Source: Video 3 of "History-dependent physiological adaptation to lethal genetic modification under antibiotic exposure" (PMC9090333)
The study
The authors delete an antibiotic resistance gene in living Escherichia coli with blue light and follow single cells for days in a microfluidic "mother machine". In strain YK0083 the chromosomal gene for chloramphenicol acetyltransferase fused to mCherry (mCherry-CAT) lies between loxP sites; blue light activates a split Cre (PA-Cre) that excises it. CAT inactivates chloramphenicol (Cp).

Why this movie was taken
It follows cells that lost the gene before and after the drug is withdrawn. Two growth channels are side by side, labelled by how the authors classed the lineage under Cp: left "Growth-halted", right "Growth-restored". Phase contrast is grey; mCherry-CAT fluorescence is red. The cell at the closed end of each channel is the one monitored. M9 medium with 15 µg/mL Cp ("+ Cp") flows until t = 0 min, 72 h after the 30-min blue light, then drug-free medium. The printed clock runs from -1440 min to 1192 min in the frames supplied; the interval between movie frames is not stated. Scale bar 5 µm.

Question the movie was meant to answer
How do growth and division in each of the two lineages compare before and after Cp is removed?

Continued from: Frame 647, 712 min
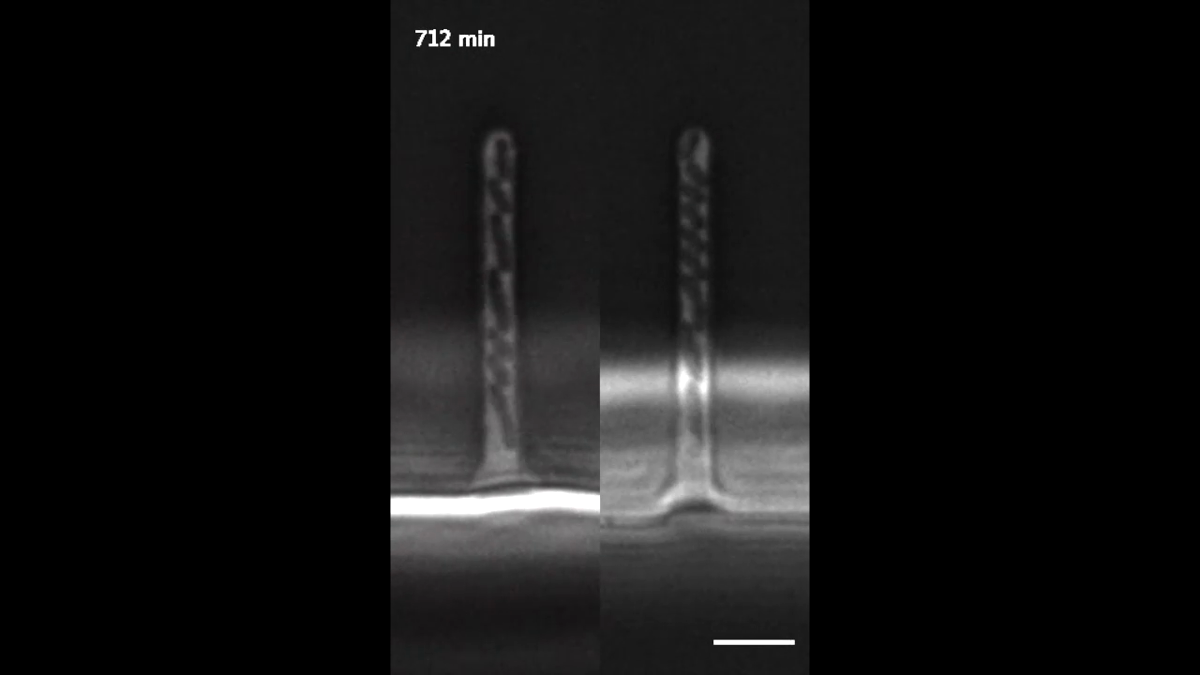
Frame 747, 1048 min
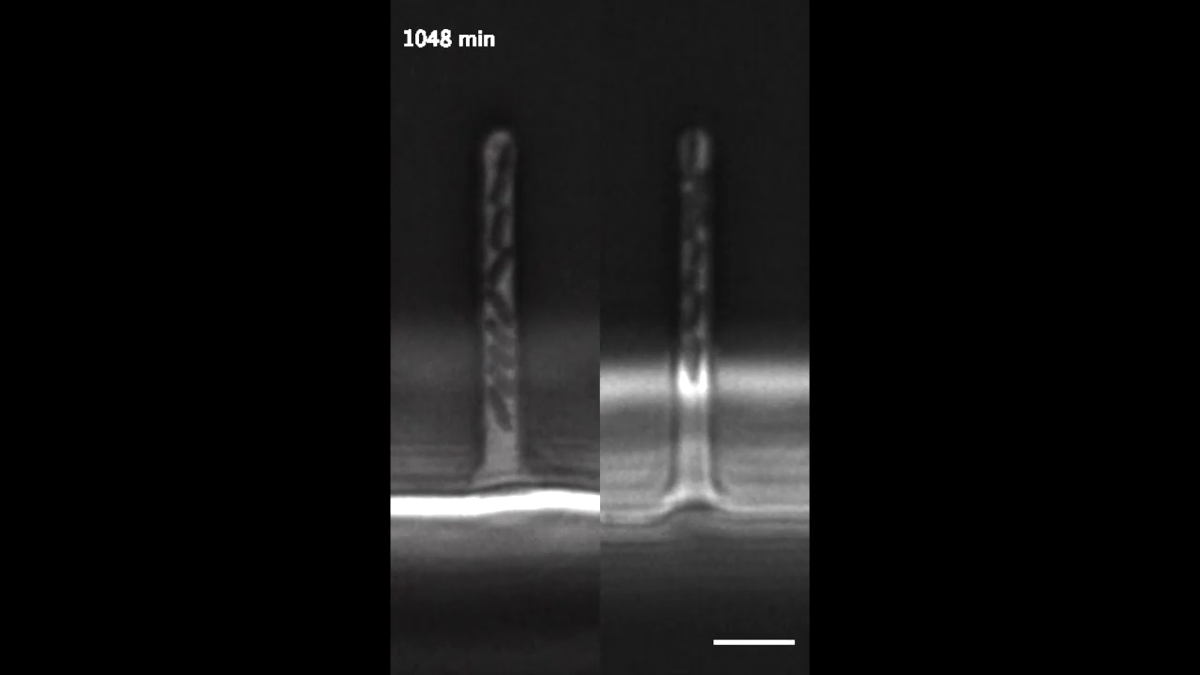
Both lineages keep growing and shedding cells without chloramphenicol, so recovery of the growth-halted lineage is sustained. Its outermost pole drops from about 20 µm to 15 µm from the closed end by 772 min as outer cells wash away, and is back near 19 µm by 812-828 min. Further losses follow, so shedding at the mouth balances new biomass. Boundaries in the inner file spread with a doubling time of roughly 2-3 h.

The rod at the closed end now shows repeated cycles. It lengthens to 4-5 µm or more, then shortens as a similar cell appears just beyond it, at about 760-772, 852-868, 932-940 and 1012-1020 min. At 860 min the new boundary is visible across the upright rod, which makes septation the best reading; in the others one daughter also swings sideways. These events lie about 70-100 min apart, faster than the file estimate, so one may be rearrangement. Even so, elongation and division are clearly coupled again in the cell nearest the closed end.

The growth-restored file also loses outer cells by 772 min, refills almost to its mouth by 880 min, and ends near 15 µm after another loss. Softer contrast hides its inner septa. mCherry-CAT stays undetectable in both, as expected for lineages that have lost the gene.

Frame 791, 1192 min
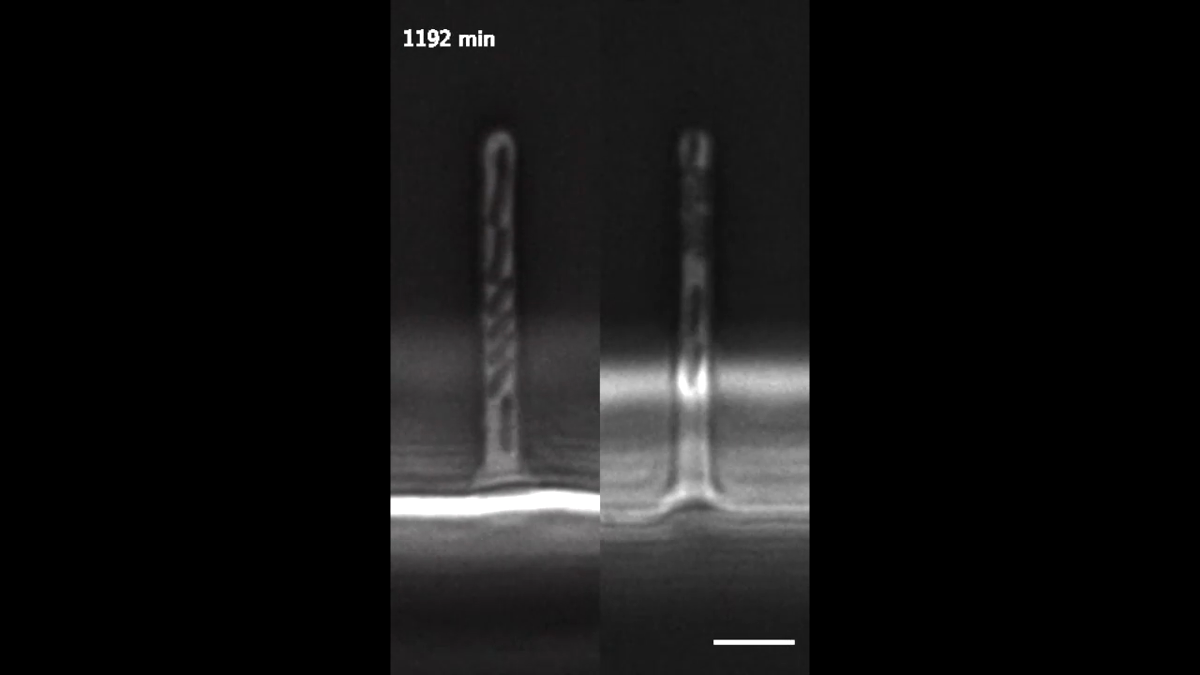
Nearly 20 h after chloramphenicol withdrawal, the growth-halted lineage is still producing cells as fast as it sheds them, and the cell at its closed end divides once more. That rod elongates to about 6 µm by 1132 min. At 1140 min a clear boundary crosses it about 4.5 µm from the closed end, leaving two cells end to end that stay distinct at 1152 min. The upright geometry makes this its most convincing division. The inner daughter then lengthens again, to nearly 5 µm by 1192 min. The outermost pole falls from about 20 to 16.6 µm by 1120 min and is back near 20 µm by 1140 min, too fast for growth, so it mostly reflects loose cells sliding. Boundaries in the inner file give a doubling time near 2 h.

The growth-restored file reaches about 19 µm by 1068 min, then loses outer cells. By 1192 min a gap of 1.5-2 µm separates its inner cells from the outer ones. Growing neighbours push by contact, so the outer cells probably slid mouthward passively after 1172 min. Pole position therefore overstates growth here.

mCherry-CAT remains undetectable in both: the lineages differed in growth under drug, but both proliferate without it.

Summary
Each *E. coli* file is confined in a dead-end channel, and flow removes outer cells. Without new CAT, chloramphenicol inhibits ribosomes and so limits the proteins available for elongation and division. From -1440 min neither lineage shows detectable mCherry-CAT, though traces cannot be excluded.

Under drug, the growth-restored lineage keeps replacing its cells, with a rough doubling time of 4-6 h. Its monitored cell divides near -268 min and probably again between -80 and -52 min. The growth-halted rods keep nearly the same oblique arrangement for 24 h, without division or visible lysis. They are not perfectly still: inner boundaries shift by less than 1 µm, mostly in the last five hours, and the outermost pole creeps about 3 µm toward the mouth.

After withdrawal at 0 min, outer cells leave both channels by 8 min, probably through a flow disturbance. The halted file barely advances until about 120 min, then elongates, and septa cross its innermost rod at about 200-212 and 264 min. It then grows and sheds cells through 1192 min with a doubling time near 2 h, as expected when inhibition is reversible. The restored lineage also speeds up.

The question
Before withdrawal, the restored lineage grew slowly and divided, while the halted lineage hardly grew and did not divide. Frames from -1440 to -32 min show this. After withdrawal both grew and divided at broadly similar rates: the halted file recovered between about 120 and 264 min, and both files shed and replaced cells through 1192 min.

The movie answers clearly for the files and, for division, fairly clearly in the cell nearest each closed end before withdrawal. For the halted lineage after withdrawal, its closed-end cell divides repeatedly, most clearly near 860 and 1140 min. The identity of that cell is less certain, because cells slide into the pale closed end between 400 and 408 min. Slanted, overlapping rods hide other septa. One lineage per class cannot show how typical either is.

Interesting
1. Recovery lagged by roughly two hours, probably longer than drug efflux takes. Halted cells may have had to rebuild ribosomes; elsewhere, strains with very few rRNA operons restarted later after ribosome-targeting drugs [PMC5296603]. The delay is fairly secure, its cause a guess. Imaging a ribosomal promoter reporter and a ribosomal-protein fusion during withdrawal, with varied drug exposure, would test this.

2. "Restored" growth was still inhibited: the outermost pole usually advanced near 0.03 µm/min under drug but near 0.1 µm/min from about 110 min after withdrawal. This suggests tolerance with partly free ribosomes rather than full resistance. Confidence is moderate, since loose cells slide. Segmenting single cells in narrower channels and measuring translation across drug doses would test it.

3. "Halted" may mean very slow rather than zero growth. The outermost pole moved from about 17 to 20 µm over 24 h, and inner boundaries moved about as far from -172 to -32 min as in the 20 h before. Slow elongation or a late escape from arrest could do this, but so could sliding; confidence is low. Following isolated halted cells for longer under constant drug would distinguish these.

4. The pale space at the halted closed end held a small dark body that wandered at random from -1440 until about 400 min. It is probably fluid, perhaps from a lysed cell, rather than the monitored cell itself. A membrane dye would show whether an envelope surrounds it.

